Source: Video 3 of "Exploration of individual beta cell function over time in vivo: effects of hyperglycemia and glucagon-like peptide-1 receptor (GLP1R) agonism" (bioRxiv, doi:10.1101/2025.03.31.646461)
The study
The authors follow calcium activity in individual beta cells of mouse pancreatic islets over time, in culture and after grafting into the anterior chamber of the eye.

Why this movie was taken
It belongs to the in vitro part. Isolated islets from Ins1Cre:GCaMP6f mice express the calcium sensor GCaMP6f in beta cells (green, brighter when calcium rises) and were infected with an adenovirus carrying photoactivatable PA-mCherry (presumably the magenta). In an earlier session, a cell chosen by its calcium timing (a "leader", among the earliest to respond in each wave) was photolabelled with 405 nm light. This is the confocal re-imaging 24 h later. Single panel; more than one magenta patch is visible, and which is the targeted cell is not marked. The first session was recorded at 6 Hz in 11 mM glucose; rate, glucose and scale are not stated for this movie.

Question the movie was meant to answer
How does calcium change across the islet in this second session, and how does the photolabelled cell's timing compare with that of other cells?

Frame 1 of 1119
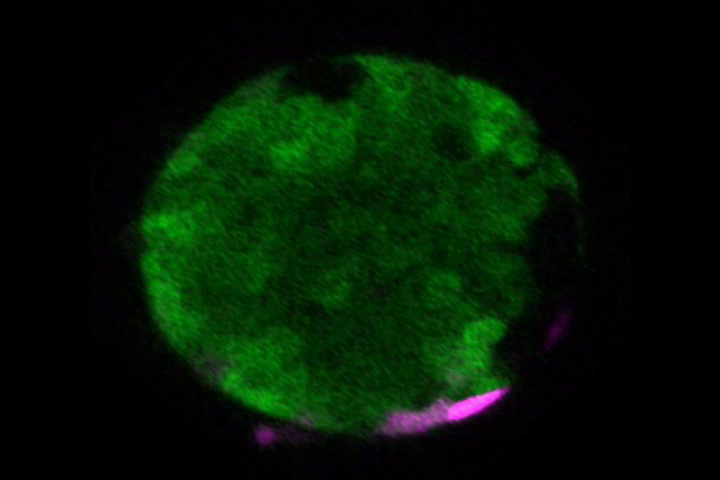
This optical section cuts through an isolated mouse islet, a ball of mostly beta cells that act as electrically coupled glucose sensors. From other work, glucose metabolism raises ATP, closes K-ATP channels and depolarizes the membrane, so calcium enters through voltage-gated channels and triggers insulin release. Connexin-36 gap junctions pass depolarization between neighbours, so calcium rises can sweep the islet as waves, with "leader" cells rising first. The experiment asks whether a leader tagged a day earlier still rises early, or whether the role passes to other cells.

Right now GCaMP6f reports low to moderate, uneven calcium, with no obvious wavefront. The core is dim, while small groups of cells near the rim are brighter. One frame cannot separate higher calcium from stronger sensor expression, or from light lost deeper in the tissue. The unlit gaps are probably alpha or delta cells, vessel spaces or beta cells lacking sensor.

PA-mCherry is strongest in a thin, spindle-shaped profile at the islet edge, beside a weaker patch, with fainter spots along or just outside the rim. In the study's photolabelling movie the light tags just such a flattened crescent at the islet edge together with neighbouring cells, and the crescent carries GCaMP6f before tagging. The thin profile and its neighbour are therefore the best candidates for the tagged leader, although this movie does not mark it.

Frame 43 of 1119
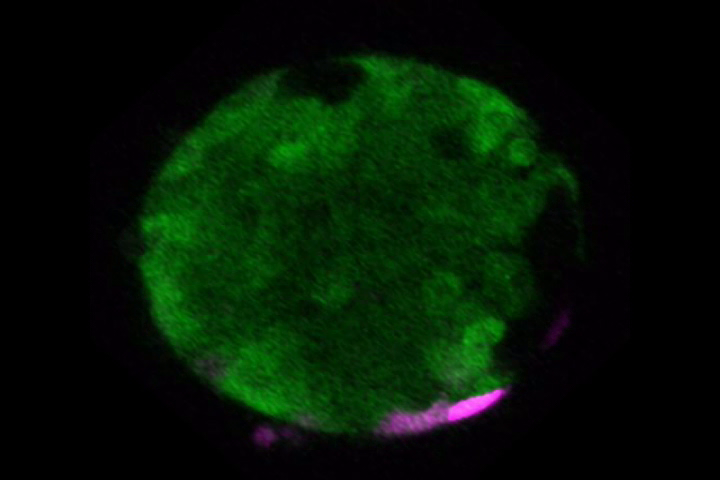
The islet is already firing: its beta cells produce a run of brief calcium pulses, including one that crosses the whole section. Mean GCaMP6f signal rises slightly around frames 5, 15 and 23, nearly doubles at frame 31, and is close to baseline again by frame 33. The quiet tissue at frame 43 is therefore a gap between pulses. At frame 31 core, rims and lobes rise together, as expected if gap junctions carry depolarization through the islet.

The pulses come 8 to 10 frames apart. The clock in the first-session movie gives 0.64 s per frame; if that holds here, they come every 5 to 6 seconds and last about a second. That is close to the 8 or so fast oscillations per minute reported in mouse islet cells at 12 mM glucose [PMC8021717], whereas 6 Hz would make them improbably fast.

The PA-mCherry-bright profile and the weaker patch beside it also gain GCaMP6f signal at frame 31, less than the neighbouring cluster. Some of that gain may be light from the cluster, but the tagged cells are not clearly silent. A pulse this short is raised in only one sampled frame, so its order of firing is not visible.

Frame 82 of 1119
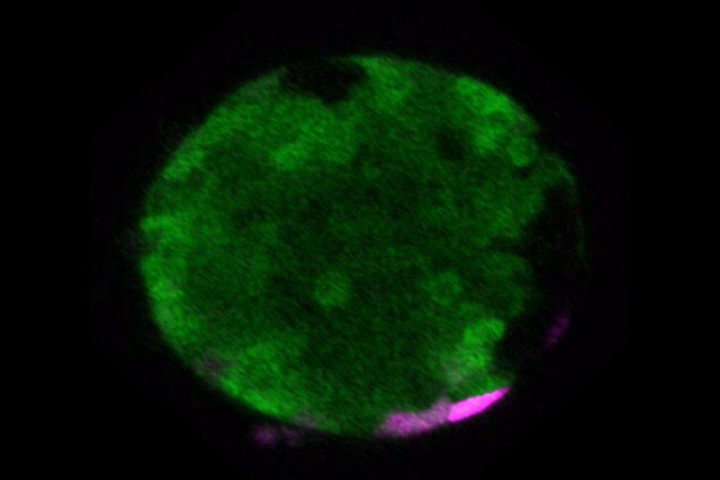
The beta cells keep firing, with another islet-wide calcium pulse at frames 56 to 57. Mean GCaMP6f signal nearly doubles there, from baseline at frame 55, and is back near baseline by frame 59, so the whole section rises and falls within about four frames, roughly 2.5 seconds at 0.64 s per frame. PA-mCherry does not brighten with it, which argues against a change in illumination or focus. Dark nuclei stand out inside many bright cells. That fits a short burst of action potentials spread through gap junctions, probably ended by potassium currents and calcium pumping.

Smaller rises come before and after, around frames 49, 65 and 75, followed by a broad one at frame 79 that is stronger at the opposite rim than in the cluster beside the PA-mCherry-bright profile. A rise that looks small may simply be one caught on its flank, since a pulse lasts little longer than the gap between samples.

The small round rim cell gains least for its brightness, so its steady glow is no sign of high activity. The labelled profile and its neighbour rise with the pulses at frames 57 and 79, modestly, and light from adjacent cells could contribute. Most cells are already high at frame 57, so the order of firing is unresolved.

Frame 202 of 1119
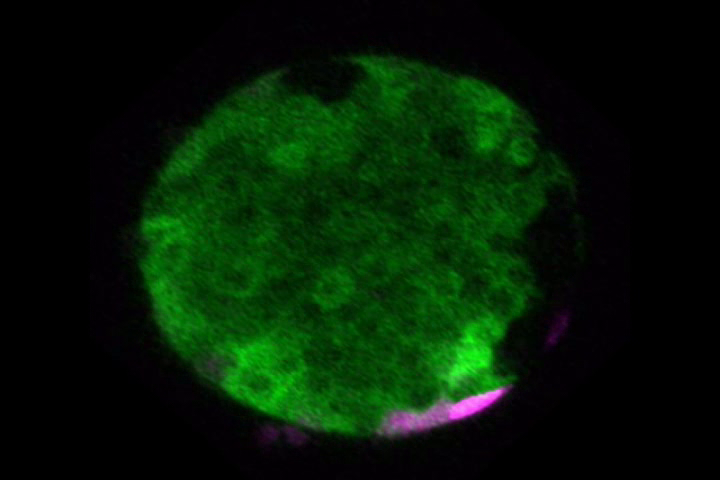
The beta cells fire at least a dozen calcium pulses through this stretch, about every 6 to 12 frames, or 4 to 8 seconds at 0.64 s per frame. The strongest sampled ones, at frames 135 and 191, reach nearly every part of the section; others, such as frames 99 and 107, look weaker, some perhaps because they were sampled on a flank. There is no long lull.

Several sampled moments are regionally uneven in the same way. At frames 125 and 171 the core and the cluster beside the PA-mCherry-bright profile are high while the opposite rim is much lower. At frames 201 to 202 that cluster and the rim group farther along the same side are strong, with only a small rise at the opposite rim, and by frame 203 the whole islet is near baseline. Either the core and this side fire first and gap junctions recruit the opposite rim late and weakly, or some pulses hardly reach it.

The weaker PA-mCherry patch reaches about half of its largest response at frame 201 and the bright profile about a third, between the cluster and the opposite rim. The faintly labelled patch inside the cluster follows the cluster so closely that its own signal cannot be separated.

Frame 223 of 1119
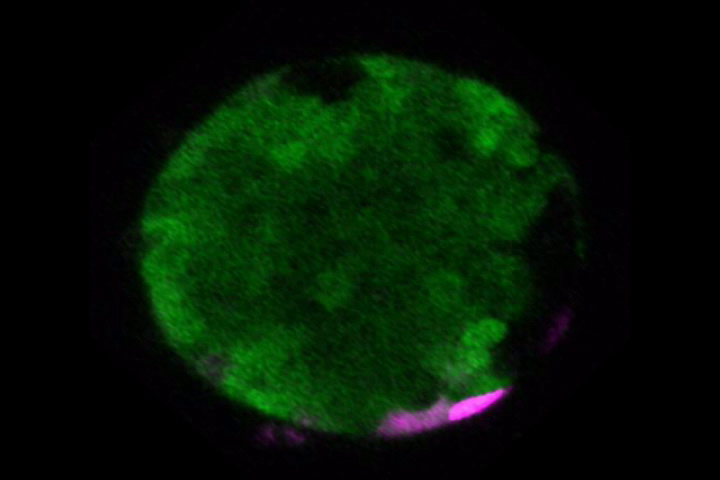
The beta cells end the cluster-weighted pulse at once, then fire a separate, weaker pulse with a different balance. Every region is near baseline from frame 203 through frame 207. At frame 209 the opposite rim, its small bright cell and the central cell are ahead of the cluster beside the PA-mCherry-bright profile, and by frame 211 all are quiet again. At 0.64 s per frame about 5 seconds separate the two events, so the opposite rim at frame 209 is not the late arrival of the same wave.

A further modest pulse, much the same in every region, follows at frame 221 and is over by frame 223. The islet is thus keeping a rhythm rather than settling.

The change of balance need not mean that different cells drive each pulse. A pulse lasts about as long as the gap between samples, so frame 209 may catch a wave late, when early cells have already fallen and the opposite rim is still raised. Shifting excitability would look similar. The labelled profile rises little at frame 209 and the weaker patch slightly more, with no visible lead.

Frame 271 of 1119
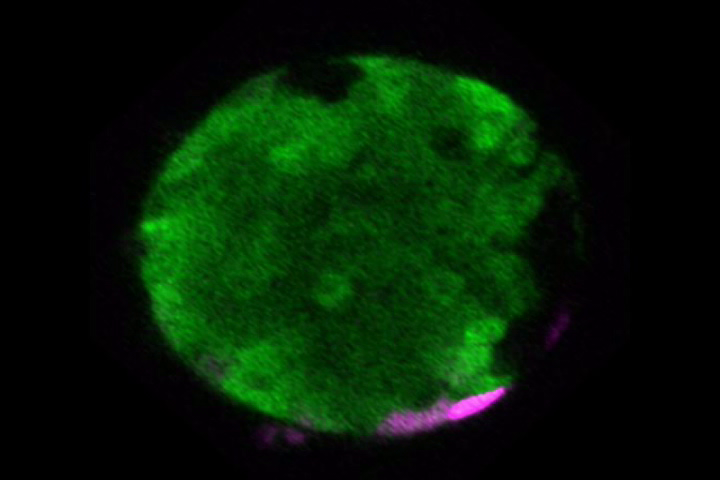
The beta cells speed up and fire repeatedly, with pulses at frames 237, 243, 249 and 256 to 257, then another at frame 271. The first four are only about 6 to 8 frames apart, some 4 to 5 seconds at 0.64 s per frame, after which the islet is quiet for about 8 seconds. PA-mCherry stays steady throughout.

The regional balance changes from pulse to pulse. Core, cluster and notch tissue are strong at frames 237 and 243. At frame 249 the core and the cluster beside the PA-mCherry-bright profile are near their maxima while the opposite rim is low. At frames 256 to 257 the opposite rim and the rim group along the same side flare, with the rim beside the small round cell almost unchanged. Frame 271 is weaker and fairly even, with the small opposite-rim cell standing out.

Gap junctions probably link all these regions, since each takes part in the broad pulses, but the single raised samples could be early or late parts of a travelling wave as well as different degrees of recruitment. The labelled profile and its neighbour rise clearly at frames 243 and 249, with the cluster, and little at frames 257 and 271.

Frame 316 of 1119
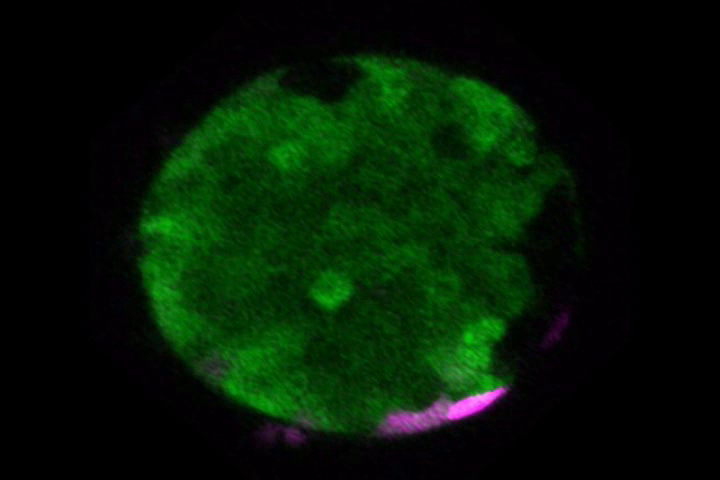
The beta cells continue pulsing, around frames 283, 291 and 299, then enter a longer calcium rise that is raised from frame 311 to frame 315 and is fading by frame 316. At 0.64 s per frame this lasts over 3 seconds instead of about one, so action-potential firing probably continued longer, and here the order can partly be seen.

The core, the opposite rim, the rim group along the same side and the notch tissue are at or near their highest in the first raised sample, frame 311. The rim beside the small round cell and the lobes are then only halfway up and peak at frame 313, as the core and opposite rim are already falling. The wave therefore sweeps across the section within about a second or two.

A single central cell rises with the core but does not fall with it, so by frame 316 it stands out above quieter neighbours. It is holding calcium longer, not firing early, perhaps through slower clearance or weaker coupling to its repolarizing neighbours.

The weaker PA-mCherry patch is high from frame 311, with the early tissue. The bright profile is about half raised then and highest at frame 315, so it does not lead this wave.

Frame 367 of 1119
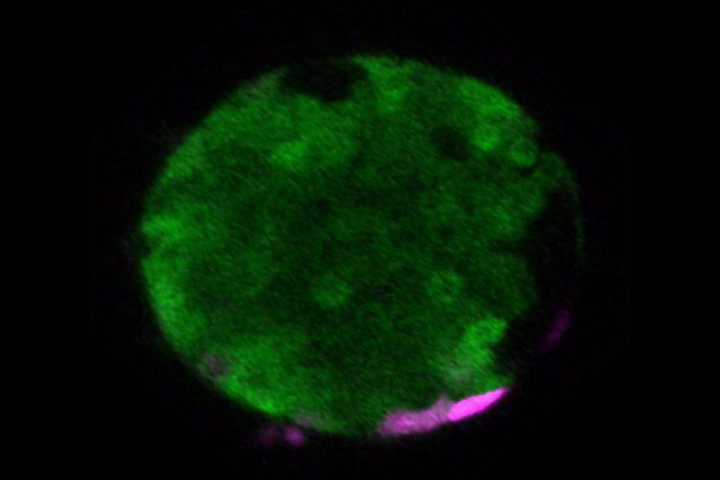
The beta cells come down from the long calcium rise, pause briefly, and return to their pulses. The central cell is the last to recover: its GCaMP6f signal halves by frame 319 and reaches baseline near frame 327, several seconds after its neighbours at 0.64 s per frame. No wave starts from it. The core ring cell dips slightly below its usual level around frames 323 to 325, as if calcium extrusion or potassium currents overshoot after strong firing, although focus could add to this.

Pulses then appear near frames 331, 339, 349 to 350 and 357, with a smaller one at frame 365. At frames 349 to 350 the opposite rim and the rim group farther along the labelled side are strong, the cluster and the weaker labelled patch about half raised, and the rim beside the small round cell barely involved. Eight frames later, at frame 357, nearly the whole section fires, core and central cell included, and is quiet by frame 359.

The coupled network thus moves from a partial to a broad pulse in about 5 seconds. The faintly labelled patch at the opposite rim rises a little, closely tracking its neighbours, so this may be their light or a weakly responding beta cell.

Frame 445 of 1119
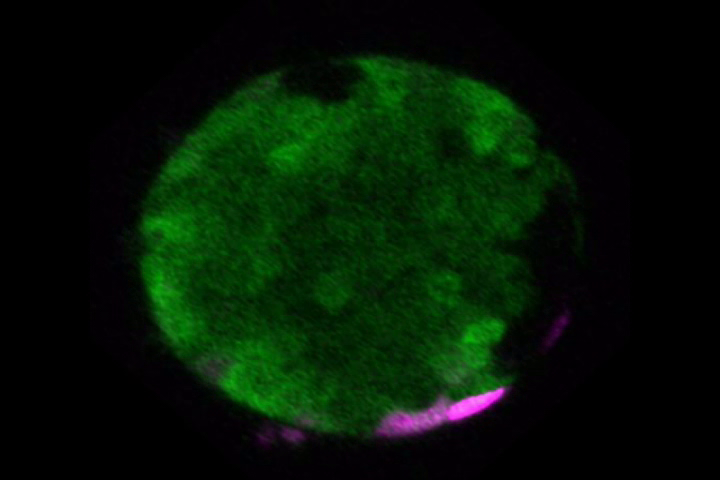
The beta cells settle into a steady rhythm of modest calcium pulses, near frames 371, 381, 389, 399, 409, 419, 429 and 439. At 0.64 s per frame they come about every 6 seconds, and the gaps are regular rather than irregular. In other mouse islets, fast oscillations of this kind reflect bursts of electrical activity set by calcium feedback on ion channels, whereas slow metabolic oscillations take minutes [PMC8021717].

Most of these samples are low, but because a pulse lasts little longer than the sampling gap, some must be flanks of larger events. At frames 371 and 389 the rims and core rise together. Frame 419 is different: the cluster beside the PA-mCherry-bright profile is near its maximum and the core well raised, while the opposite rim has barely moved. This resembles earlier cluster- and core-weighted moments and fits either an early phase of a wave from that side or a pulse that fails to reach the far rim. The central cell joins as a ring of cytoplasm.

The labelled profile and its weaker neighbour are somewhat under half raised at frame 419, behind the cluster but ahead of the opposite rim. The faintly labelled patch in the cluster cannot be told apart from the cells around it.

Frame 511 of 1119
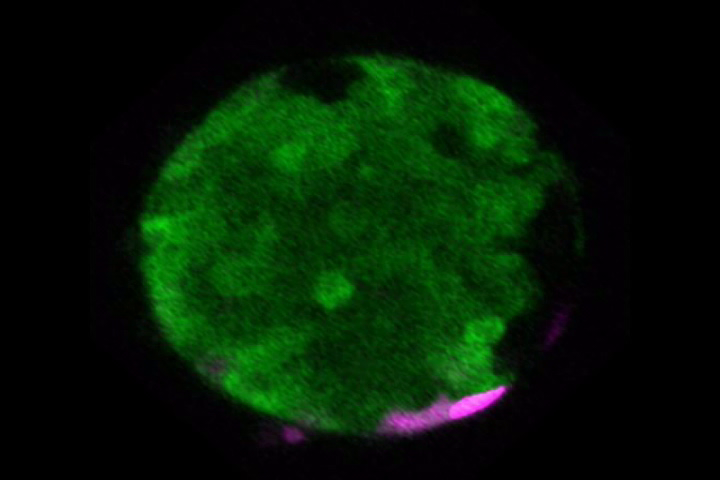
The beta cells keep their rhythm through pulses near frames 449, 459, 471, 481 and 493, then launch a second long calcium rise, and this one shows its direction. All regions are at baseline at frame 501. At frame 503 the core and the cluster beside the PA-mCherry-bright profile have reached 80 to 90 percent of their peak, while the opposite rim and the rim beside the small round cell are still below 15 percent. By frame 505 everything is at its maximum. The wave therefore starts in the core and cluster side of this section and reaches the far rims about a second later at 0.64 s per frame. Its true origin could lie above or below the section; in whole-islet imaging, wave-starting cells sit at the periphery and change over time [PMC11820133].

The labelled tissue is early here. The weaker PA-mCherry patch is at about 73 percent and the bright profile at about 64 percent at frame 503, well ahead of the far rims but not ahead of the cluster or core, and partly perhaps lit by the cluster.

Frame 511 is the falling phase. Most tissue is down to about a fifth of its peak, while the central cell alone stays high, again because it recovers slowly rather than because it leads.

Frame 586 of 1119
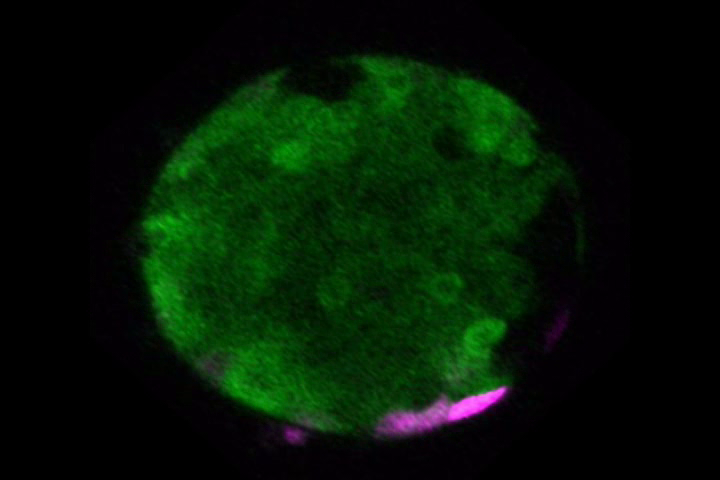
The beta cells finish the long rise, pause, and start pulsing again. Most tissue is near baseline by frame 515, but the central cell stays up until about frame 521, which confirms slow recovery of calcium in that cell. The islet then stays quiet until about frame 527, some 8 seconds at 0.64 s per frame, probably while potassium currents and pumps restore excitability.

Pulses resume near frames 529, 535, 547, 555, 567 and 577, with no long silence after. Their sampled balance alternates. At frame 535 the opposite rim and the rim group along the labelled side dominate, and at frame 567 the small opposite-rim cell does. At frame 577 the cluster beside the PA-mCherry-bright profile and the core are about two thirds raised while the opposite rim is flat. Cells on both sides can thus be strongly or weakly involved within a few seconds, through changing recruitment or through sampling a moving wave at different moments.

The bright profile rises most at frame 535, with the rim, and about a third of its range at frame 577, with the cluster. It shows no lead in either. Small focus shifts still change how sharply the ring-shaped cells appear, so their outline is not a measure of calcium.

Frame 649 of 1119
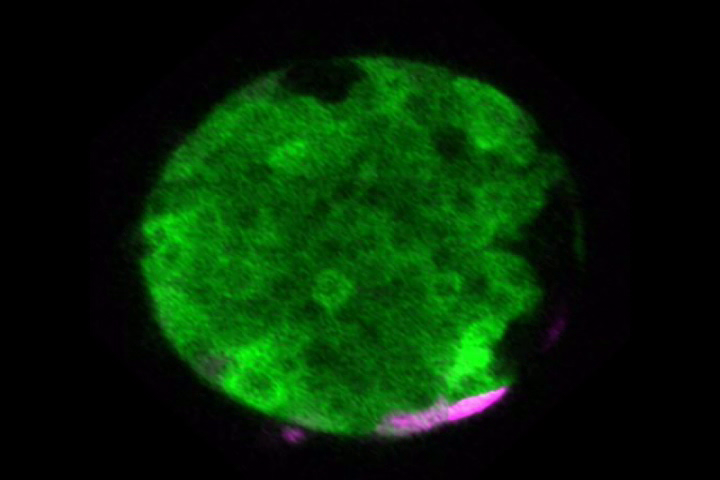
The beta cells fire a strong, broad pulse at frame 589, several smaller ones near frames 601, 613, 625, 633 and 643, and a broad one at frame 649. The spacing stays near 6 to 8 seconds at 0.64 s per frame for most of them, so wide recruitment at frame 649 does not follow a long rest.

The two broad pulses differ in balance. At frame 589 the small opposite-rim cell, the notch tissue, the central cell and the core are near their maxima and the cluster is lower. At frame 649 the core, the cluster beside the PA-mCherry-bright profile and the weaker labelled patch are near theirs, while the small opposite-rim cell and the rim beside the round cell lag far behind. The second resembles the early part of a wave starting in the core and cluster, as seen in the long rise at frame 503, but the next sample is already near baseline.

The core ring cell and small round rim cell gain least in proportion to their brightness, so they may be weakly excitable or hold more sensor at rest.

At frame 649 the bright profile is about half raised. Part of this may be glow from the cluster, and its firing relative to the other early cells is not resolved.

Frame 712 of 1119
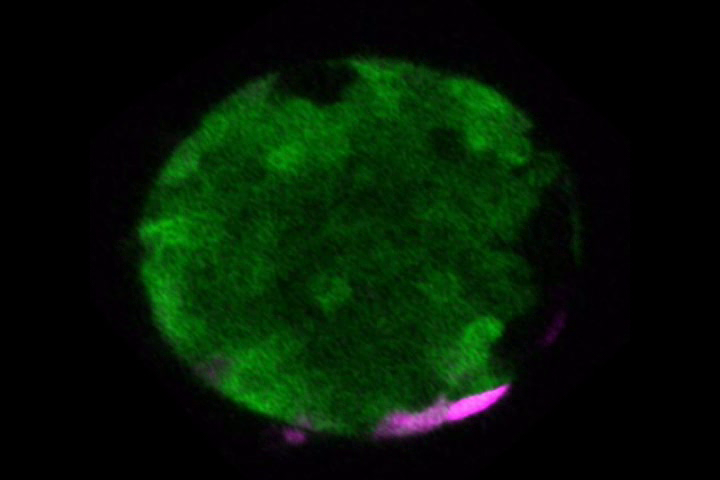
The beta cells keep firing after the broad pulse: another islet-wide one at frame 657, then pulses near frames 665, 671, 679, 689, 697, 705 and 709, before the islet nears baseline by frame 712. At 0.64 s per frame most come 4 to 6 seconds apart, so even wide recruitment neither holds calcium up nor imposes a long silence.

The last two are only 4 frames apart, about 2.5 seconds, with the islet close to baseline at frame 707. At frame 705 the rims and core rise together. At frame 709 the cluster beside the PA-mCherry-bright profile and the core are high while the opposite rim is nearly flat. The cluster and core can therefore re-fire quickly, and the opposite rim is either recruited later than this sample or still refractory. The same contrast appears at frame 689.

The labelled profile and its weaker neighbour are about half raised at frame 709 and less at frame 705, keeping company with the cluster side rather than the opposite rim. The faintly labelled patch inside the cluster rises exactly with it. Resting brightness still does not predict response: the cluster cell beside the unlit gap is brightest at rest but flares less than the middle of the cluster.

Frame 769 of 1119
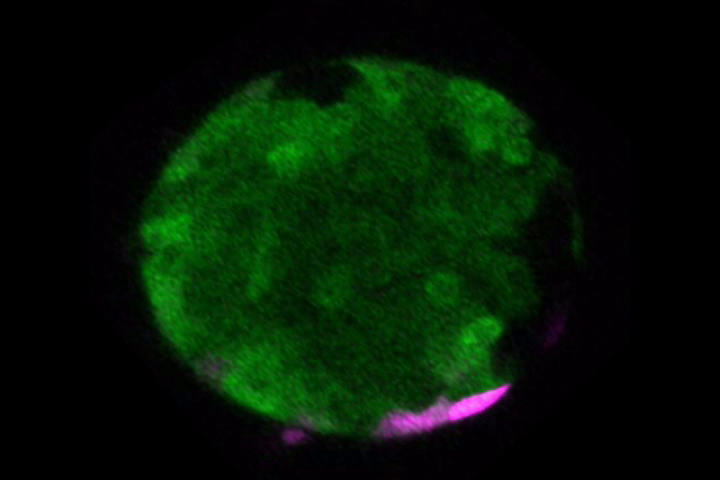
The beta cells fire two broad calcium pulses, at frames 725 and 737, a faint one near frame 751, and a rim-weighted one at frame 759 that is over by frame 765. At 0.64 s per frame the pulses come about 5 to 10 seconds apart.

At frame 725 the small opposite-rim cell, the notch tissue and the core are near their maxima, the opposite rim is also strong, and the cluster beside the PA-mCherry-bright profile is a little over half raised. Frame 737 is similar. At frame 759 the opposite rim and the rim group next to the small round cell are about half raised, the core about a third and the cluster a quarter. Gap junctions probably carry each pulse across the islet; what differs is how strongly, or at what moment of the wave, each region is caught.

The small opposite-rim cell is repeatedly among the strongest, which suggests a large calcium response or much sensor rather than early firing.

The weaker PA-mCherry patch takes a fair share of the pulses at frames 725 and 737. The bright profile rises less and lags the rims in strength, so nothing here marks it as a leader. The ring-shaped cells sharpen and blur between pulses, probably through small focus shifts.

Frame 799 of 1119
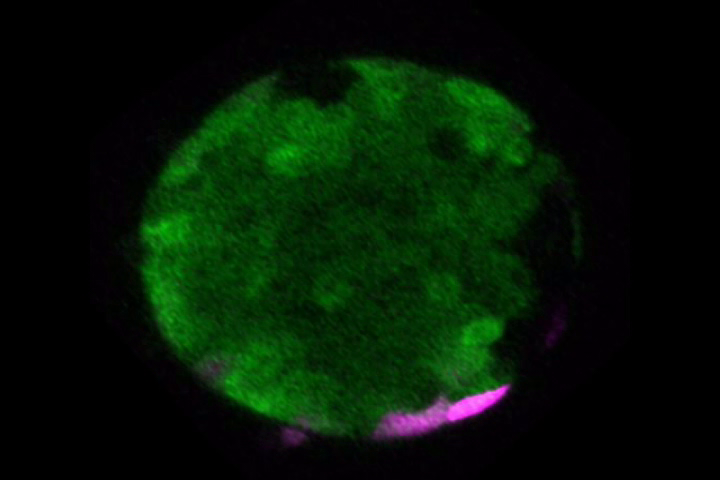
The beta cells fire a pulse at frames 771 to 773, a weaker one around frames 784 to 785, and a trace of one at frame 797 before frame 799. At 0.64 s per frame they are about 8 to 9 seconds apart, slightly slower than the rhythm of the first half.

The two main samples are nearly mirror images. At frame 771 the cluster beside the PA-mCherry-bright profile and the core are about four fifths raised, with dark nuclei standing out, while the small opposite-rim cell and the rim beside the round cell are low. At frames 784 to 785 the rim cells are stronger than the cluster. Because a pulse lasts about as long as the gap between samples, these could be the early and late phases of the same kind of wave, moving from core and cluster to the rim. They could also be pulses that recruit different regions, and neither requires a refractory period.

At frame 771 the weaker PA-mCherry patch is more than half raised and the bright profile over a third, ahead of the far rim cells but behind the cluster. They add little at frame 785. The faintly labelled patch in the cluster again rises with the cells around it.

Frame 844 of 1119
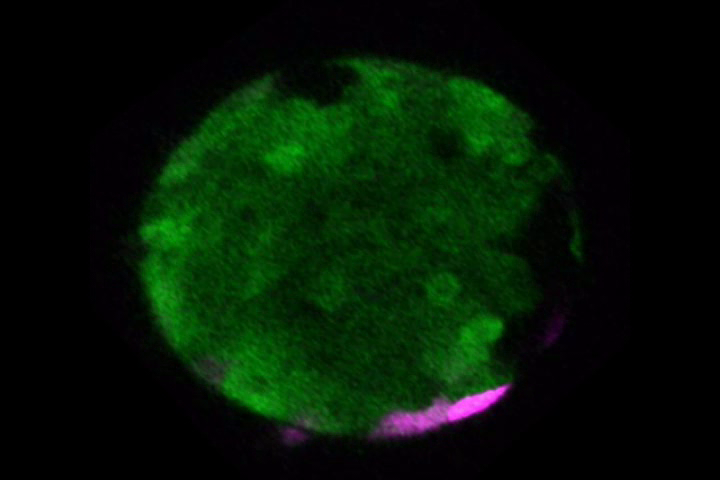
The beta cells fire three calcium pulses, at frames 807, 821 and about 833, then fall quiet by frame 844. They are 12 to 14 frames apart, roughly 8 to 9 seconds at 0.64 s per frame, so these are ordinary beats of a steady rhythm and not a run of shortening intervals. Each lasts only a sample or two, and calcium returns near baseline between them.

At frame 807 the small opposite-rim cell and the rim group beside the round cell lead in strength. At frame 821 the same opposite-rim cell is strongest, with the core, central cell and notch tissue now clearly raised. Frame 833 shows the opposite balance: the core, central cell and cluster beside the PA-mCherry-bright profile rise while the rim cells stay almost flat. Such alternation fits a wave sampled at different moments as well as it fits changing excitability.

The small opposite-rim cell is thus strong at two of the three sampled moments but absent from the third, which counts against it as a cell that fires first. The labelled profile and its weaker neighbour rise by at most about a third of their range, without a lead.

